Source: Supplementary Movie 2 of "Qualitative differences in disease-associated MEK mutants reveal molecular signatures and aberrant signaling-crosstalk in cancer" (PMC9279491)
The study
MEK1 phosphorylates and activates ERK. The authors compare MEK1 point mutations found in cancers with those found in RASopathies, a group of congenital developmental disorders, and test what each does to ERK signalling in cultured human cells.

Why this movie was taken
It is one of three matching movies of HEK293 cells stably expressing a version of HA-tagged MEK1: wild type (Movie 1), the RASopathy mutant F53S (Movie 2, this one) or the cancer mutant K57N (Movie 3). The cells also stably express ERK1 fused to GFP, so green shows where ERK1-GFP is and brighter green means more of it. The HA-MEK1 is not itself visible. Cells were stimulated with EGF (5 ng/ml), a growth factor, and imaged by fluorescence microscopy every 90 s for 30 min. There is a single panel; the printed clock runs from 00:00 to 30:00 (minutes:seconds). No scale bar is visible in the frames supplied.

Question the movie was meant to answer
In cells expressing MEK1(F53S), how is ERK1-GFP distributed between nucleus and cytoplasm, and does this change over time with EGF?

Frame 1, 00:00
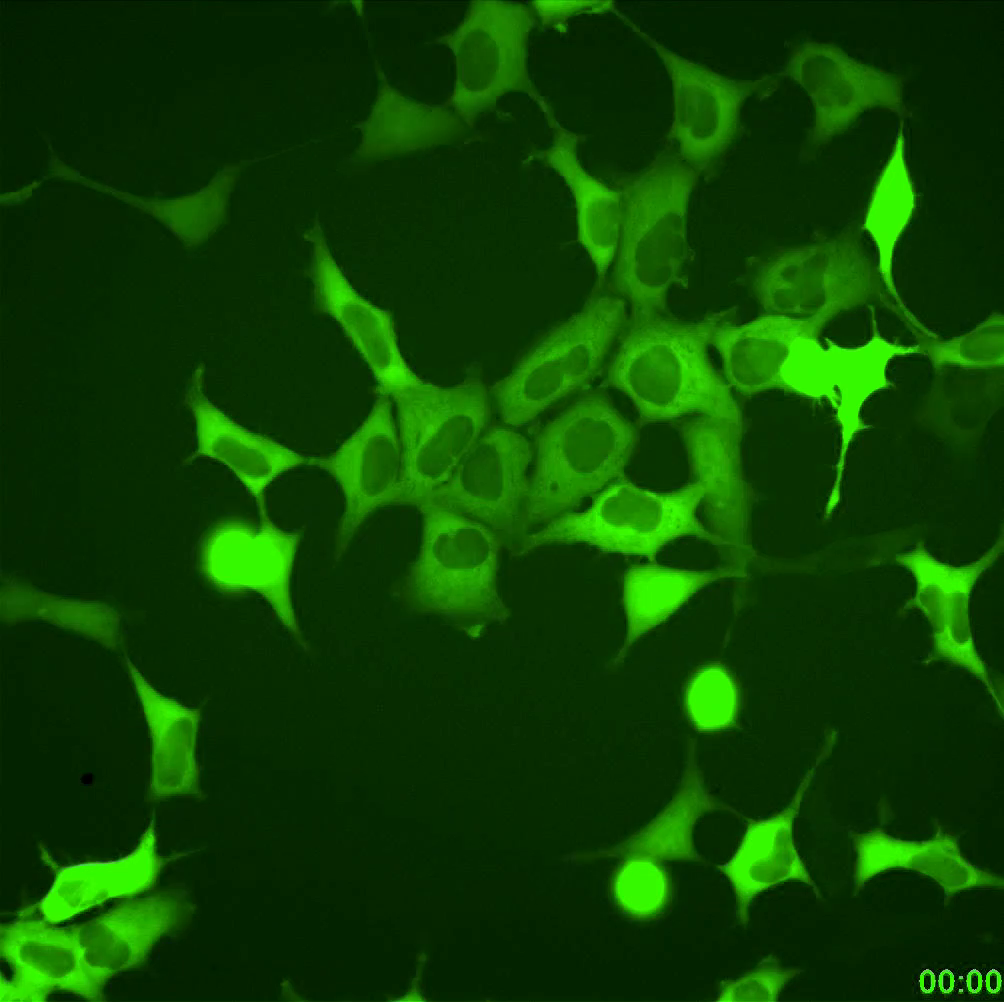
These HEK293 cells carry the RAS-RAF-MEK-ERK cascade, in which EGF binding to its receptor activates RAS, RAF then phosphorylates MEK, and MEK phosphorylates ERK on both residues of its activation loop. From other work, MEK also anchors ERK: it binds inactive ERK and, through its nuclear export signal, keeps it in the cytoplasm. Phosphorylated ERK lets go of its anchors, and part of the pool enters the nucleus (PMC6429060) to act on transcription factors. ERK1-GFP reports this relocation, not kinase activity itself. The experiment asks whether cells with MEK1(F53S), a RASopathy mutant generally described as mildly activating, hold ERK1 in the cytoplasm and release it on EGF.

At the start, ERK1 is mainly cytoplasmic. In nearly every flat cell where a nucleus can be made out, it is a sharply bounded oval or lobed area dimmer than the surrounding cytoplasm, at about 0.6 of its level across the central cluster, in both weak and strong expressers. The nuclei are not empty, though some of their signal probably comes from cytoplasm above and below. One cell at the right edge of the cluster is an exception: its apparent nucleus is already brighter than its cytoplasm. For the rest, whatever basal activity F53S has, it has not shifted most ERK1 into the nucleus, probably because the mutant, with endogenous MEK, still anchors it. The rounded and spindly, very bright cells are saturated and cannot be scored.

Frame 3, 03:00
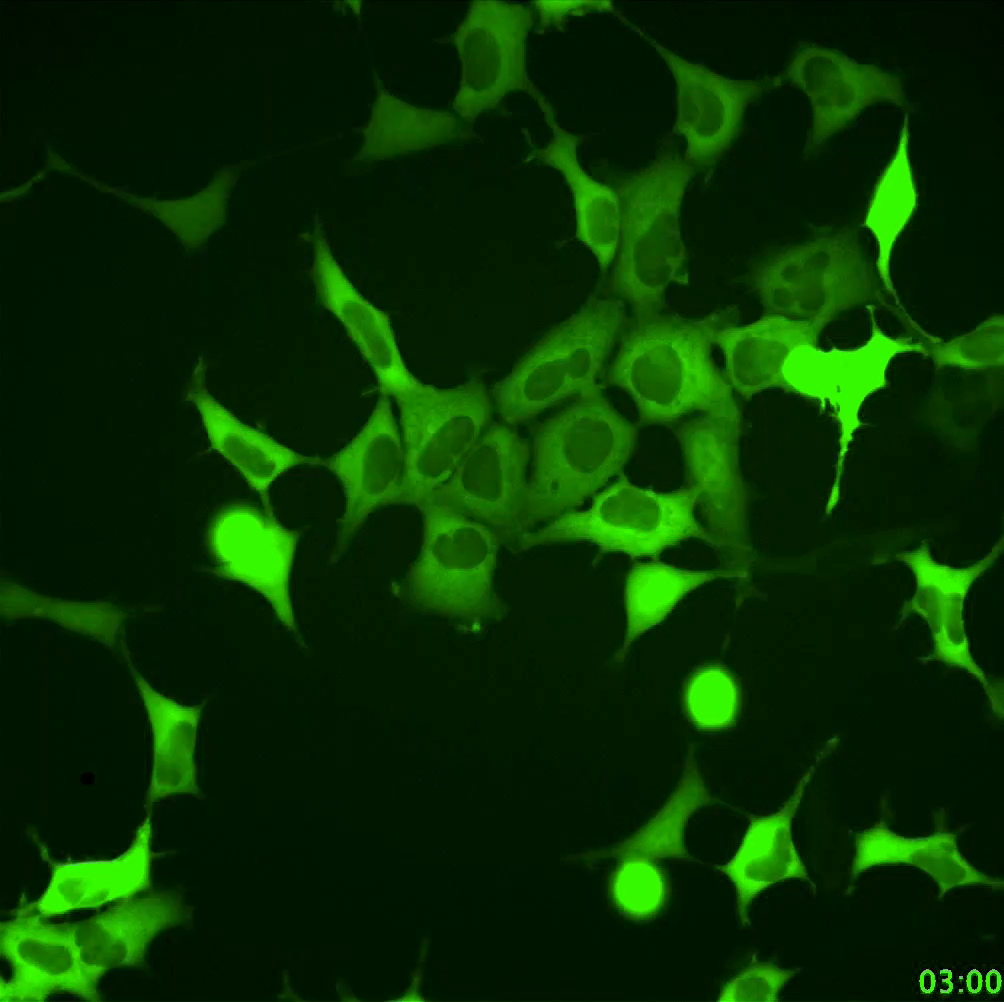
ERK1 is still held mainly in the cytoplasm three minutes in. In the flat cells of the central cluster, and in the scattered cells around it, nuclei remain clearly dimmer than the cytoplasm, with equally sharp borders and no steady filling at 01:30 or 03:00. The haze between cells fell after the first frame, so the overall darkening is not ERK1 loss, and only the nucleus-to-cytoplasm contrast can be trusted.

This does not mean the pathway is silent. In other work, EGF drives MEK and ERK phosphorylation within a few minutes, but visible nuclear build-up comes later: ERK must first leave its anchors, then import must outpace export. A small phosphorylated fraction would also be hidden by abundant ERK1-GFP. The frames do not mark when EGF was added.

A few cells remodel their margins, with small projections shifting at their edges. EGF can trigger this through Rac and PI3K, but ordinary motility would look the same.

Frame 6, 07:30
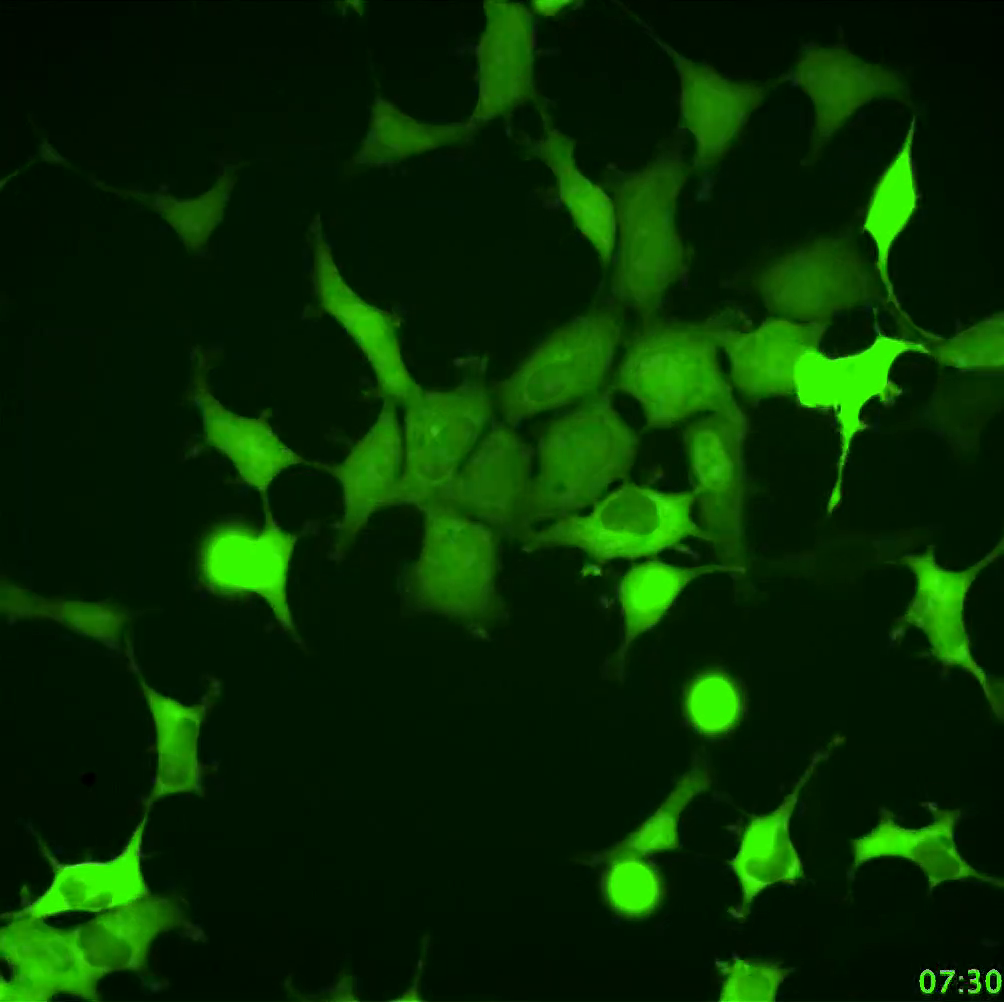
ERK1 is now leaving its cytoplasmic anchors and entering the nucleus in most cells. At 04:30 nearly all scorable nuclei still excluded it. By 06:00 most cells around and above the central cluster had lost the dark nucleus, while several inside it kept theirs, and by 07:30 most of those had filled too. Each cell switches within one or two frames, but not in step with the others. Nuclear ERK1-GFP rises while the cytoplasm beside it dims, as redistribution requires, and sharply outlined dark nuclei persist beside filled ones, so loss of focus is not the cause.

MEK, mutant plus endogenous, has probably phosphorylated enough ERK1 to free it for import faster than export returns it. The filled nuclei in the cluster now match or modestly exceed nearby cytoplasm, at about 1.0 to 1.4 times its level, partly because cells are thicker over the nucleus. The right-edge cell, nuclear-bright from the start, becomes more so. Several strong expressers lag, perhaps because more ERK1-GFP must be phosphorylated per MEK, but this is not a strict rule.

Ruffle-like projections spread over many margins from 04:30, just before most nuclei fill, which makes an EGF response more likely than ordinary motility.

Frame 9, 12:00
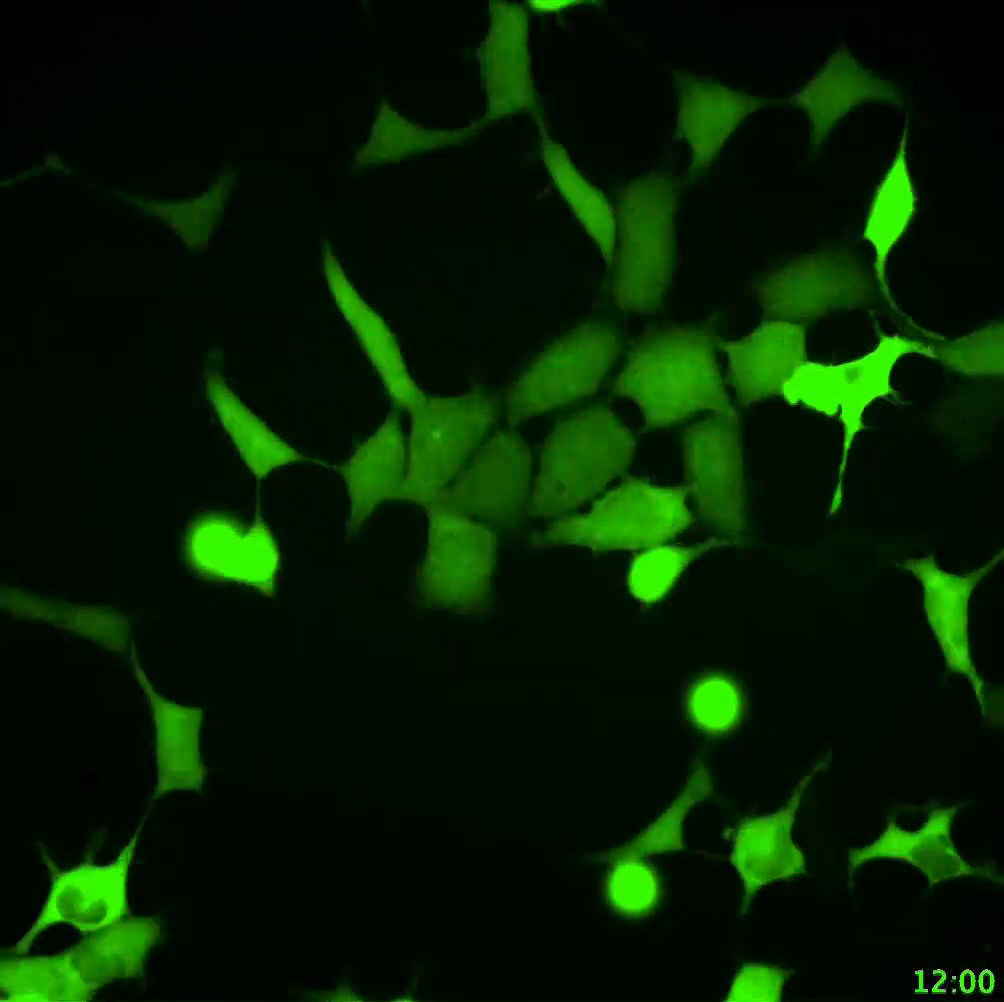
ERK1 redistribution is now reaching most of the cells that lagged, but it mostly ends in near-equal or slightly higher nuclear levels, not strong nuclear accumulation. The strong expresser below the central cluster, which excluded ERK1 at 07:30, is partly filled at 09:00 and evenly filled by 10:30; a smaller cell near the lower left fills by 09:00. A few bright cells near the lower edge still exclude it at 12:00. Probably their MEK signal is still too weak to release most of their large ERK1-GFP pool. The cell at the right edge of the cluster, whose nucleus had been brighter since the first frame, becomes almost even by 10:30–12:00. Export catching up with import could do this, but its nuclear border blurs as the cell changes shape, so loss of focus or thickening is equally possible.

The cells are also pulling in: ruffles disappear, edges smooth and gaps widen between neighbours. EGF can raise actomyosin contractility, but light stress could do the same. Contracted cells are thicker, so cytoplasm above and below can mask nuclear differences; evenness now is weaker evidence than the first filling, when cells were still spread.

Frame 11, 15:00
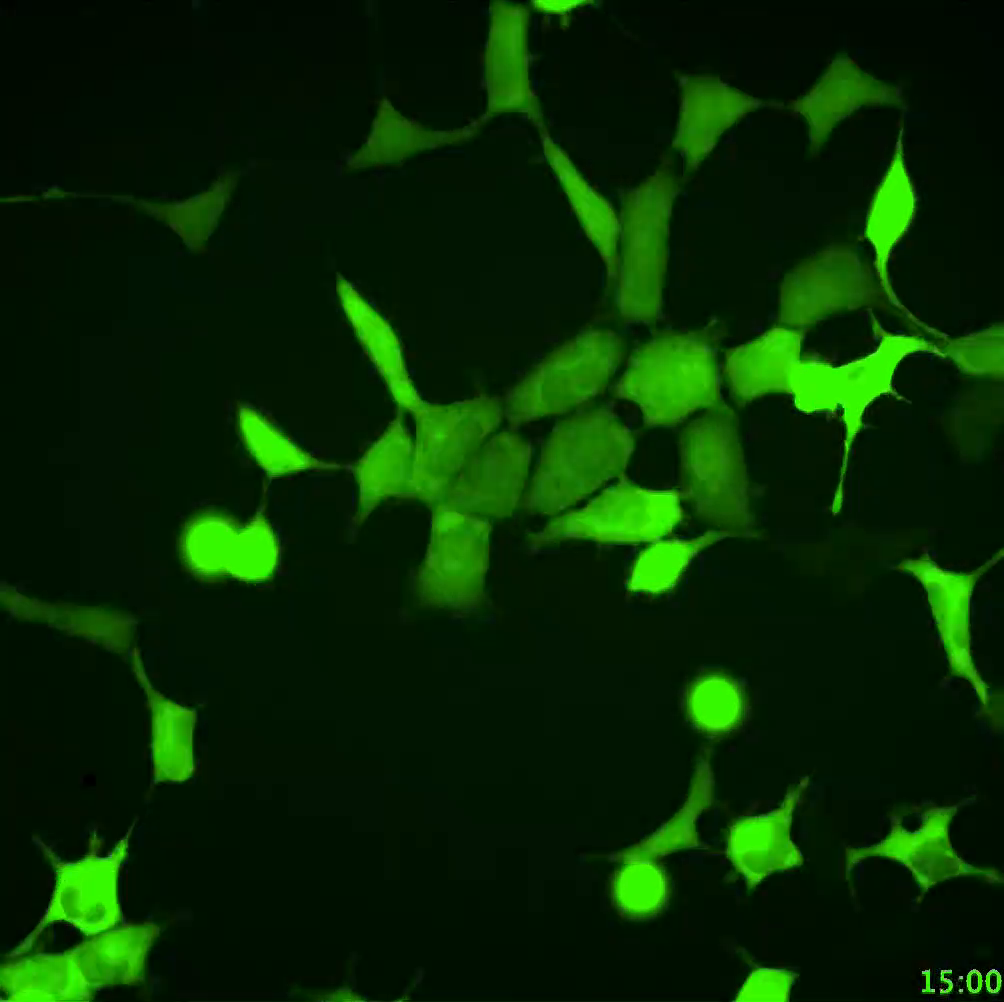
ERK1 may be starting to return to the cytoplasm in a few cells. In the central cluster, the nucleus of the upper oval cell, evenly filled at 12:00, is faintly outlined again by 15:00. Two cells to its lower left also show slightly dimmer nuclear areas. Most other scorable nuclei stay near-even. In other work, phosphatases such as the DUSPs dephosphorylate ERK, which can then rebind MEK and be exported, so falling ERK phosphorylation is one plausible cause. The contrast is weak, though, and a slight focus change could sharpen nuclear outlines; later frames must show whether exclusion deepens.

A bright cell near the lower right still excludes ERK1, as does the strong expresser at the lower left, though its dark nuclear area looks smaller as the cell contracts.

Contraction continues unevenly: the spindle cell left of the cluster shortens, and its neighbour pulls in its long tail mostly after 13:30. Their added brightness probably reflects thickening, not new ERK1.

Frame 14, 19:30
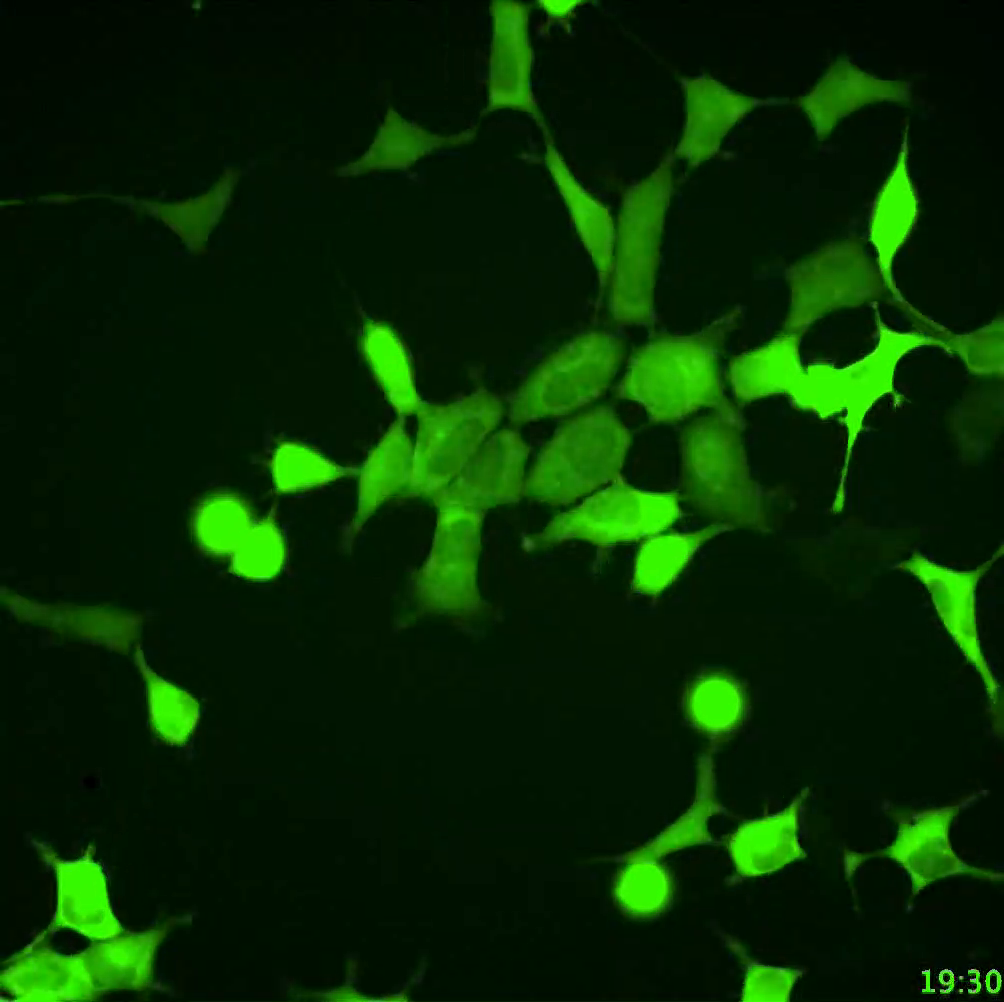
ERK1 is returning to the cytoplasm in part of the central cluster, which strengthens the tentative reading at 15:00. The upper oval cell and the two cells to its lower left now have clearer, dimmer nuclei with continuous outlines at 16:30, 18:00 and 19:30. The larger oval cell between them and the right side of the cluster, near-even at 15:00, shows a dim nucleus by 19:30. Return is not confined to the cluster: the cell at the top edge of the field has a clearly dim nucleus by 18:00. Persistence over several frames argues against a passing focus change, though sharper focus may add to the contrast.

Export is therefore probably outpacing import as phosphatases lower ERK1 phosphorylation and MEK anchors it again; neither step is visible here. Exclusion remains shallow in the cluster, and most other cells in the upper field stay near-even.

Cell shape changes also diverge. The rectangular cell at lower left pulls in its lower end by 18:00, and the spindle cell shortens mainly after that, leaving a thin fibre. Meanwhile, the cell below the cluster extends a thin margin, so contraction is no longer the only response.

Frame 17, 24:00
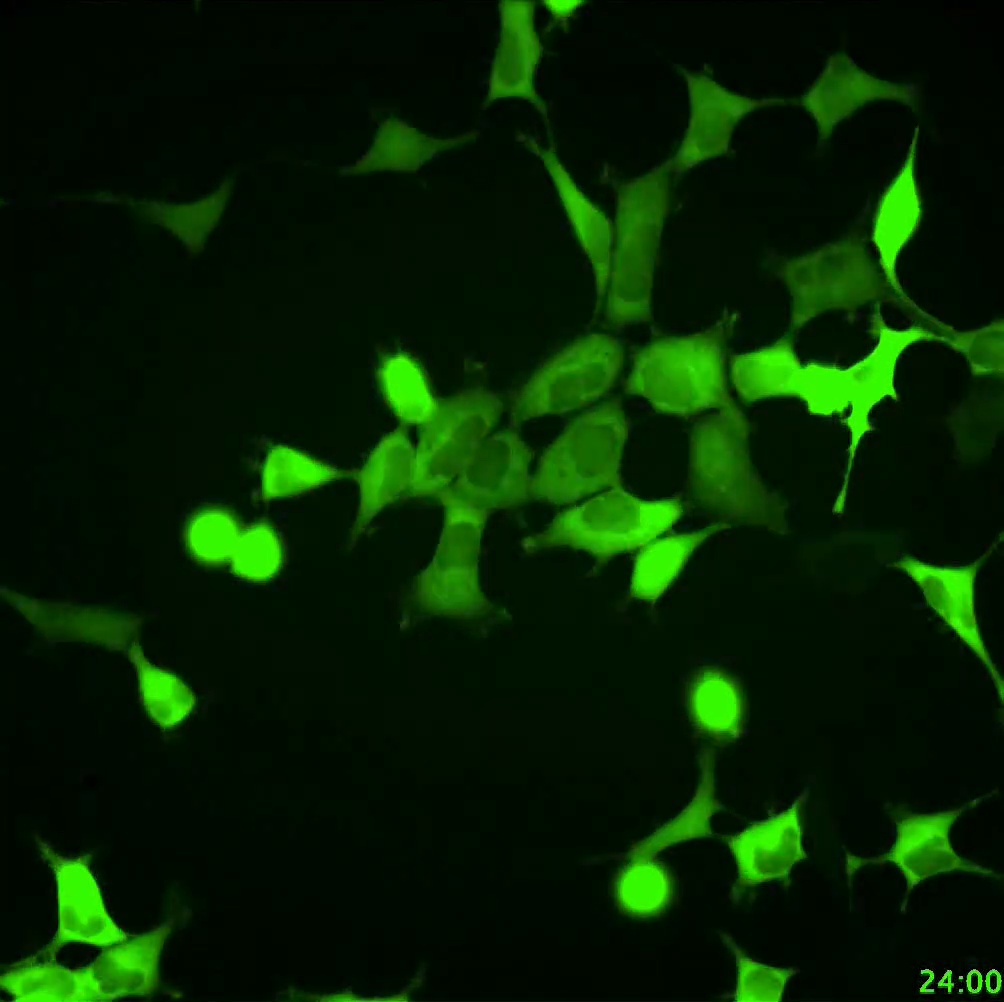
ERK1 is now returning to the cytoplasm across most of the central cluster, and exclusion is deepening. The nuclei that were shallowly dim at 19:30 grow darker against their cytoplasm, reaching about three quarters of its level in many cells by 24:00. The cell at the bottom of the cluster shows a dark nucleus from 21:00, and the strong expresser beside it, which filled late, has a distinct one by 22:30. Farther away, the teardrop cell at lower left, the cell with a many-lobed nucleus at upper right and, more faintly, the tall cell above the cluster follow. Sharper focus may help the outlines, but it would not readily explain a progressive drop in so many separate cells.

Return takes many minutes per cell, whereas filling took one or two frames. Probably phosphorylated ERK1 declines gradually, letting MEK recapture and export it. So MEK1(F53S) does not lock ERK1 in the nucleus; relocation is transient, though a few cells, such as the two at the upper right corner, are still near-even.

The spindle cell keeps shortening and rounds against the cluster, so contraction continues locally.

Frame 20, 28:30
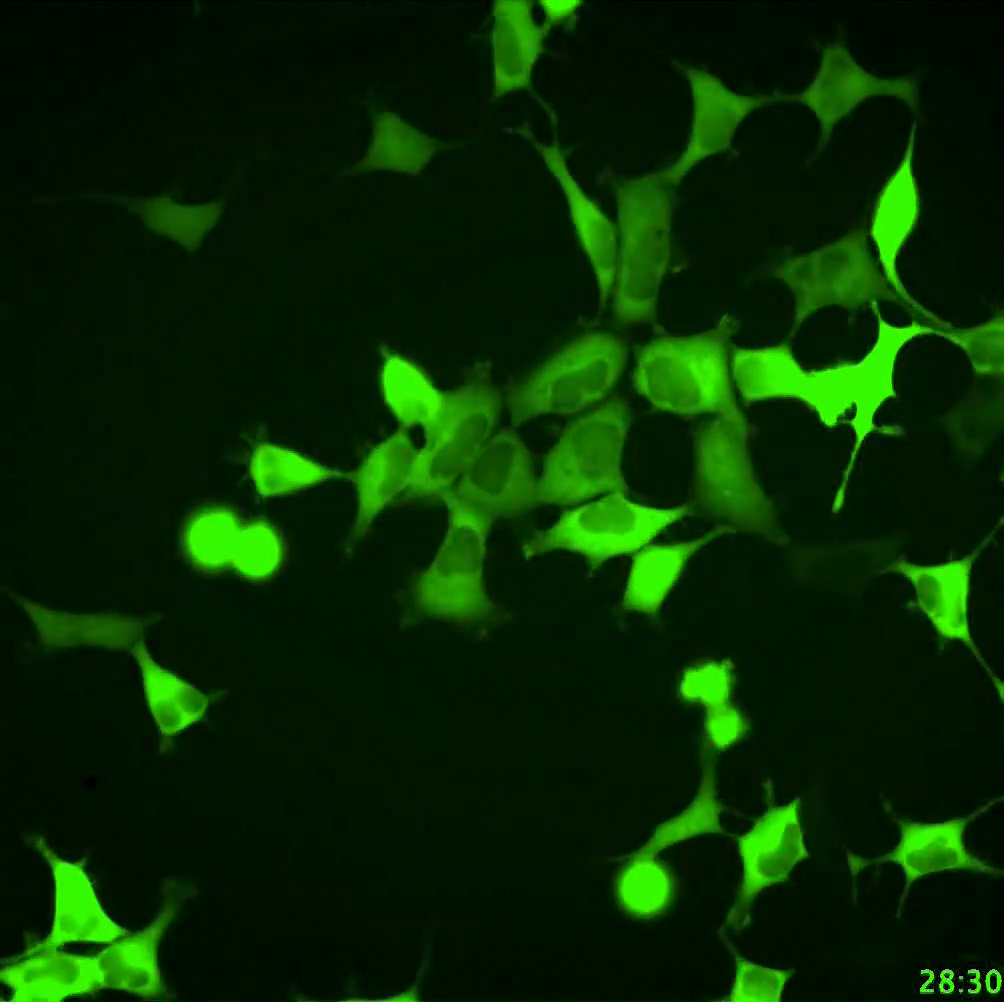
ERK1 keeps returning to the cytoplasm, and the return now reaches most of the upper cells. Nuclei in the central cluster and in the square cell to its right are darker and more sharply bounded than at 24:00, with cluster nuclei down to about two thirds of their cytoplasm. The two cells at the upper right corner, nearly even at 24:00, begin to show dim nuclei, and the tall cell above the cluster keeps its shallow one. Slightly sharper focus may contribute. Exclusion deepens at different times and to different extents, so export and MEK anchoring probably regain control separately in each cell.

Meanwhile, the bright rounded cell below the cluster divides. It elongates by 25:30, narrows at the middle by 27:00 and is pinched into two lobes by 28:30, presumably by an actomyosin ring. This order favours cytokinesis over apoptotic blebbing, despite its irregular, bleb-like surface. It had rounded for mitosis, so its shape was probably not an EGF effect.

The teardrop cell at lower left and the formerly rounding spindle cell put out new projections, suggesting that contraction is easing in some cells.

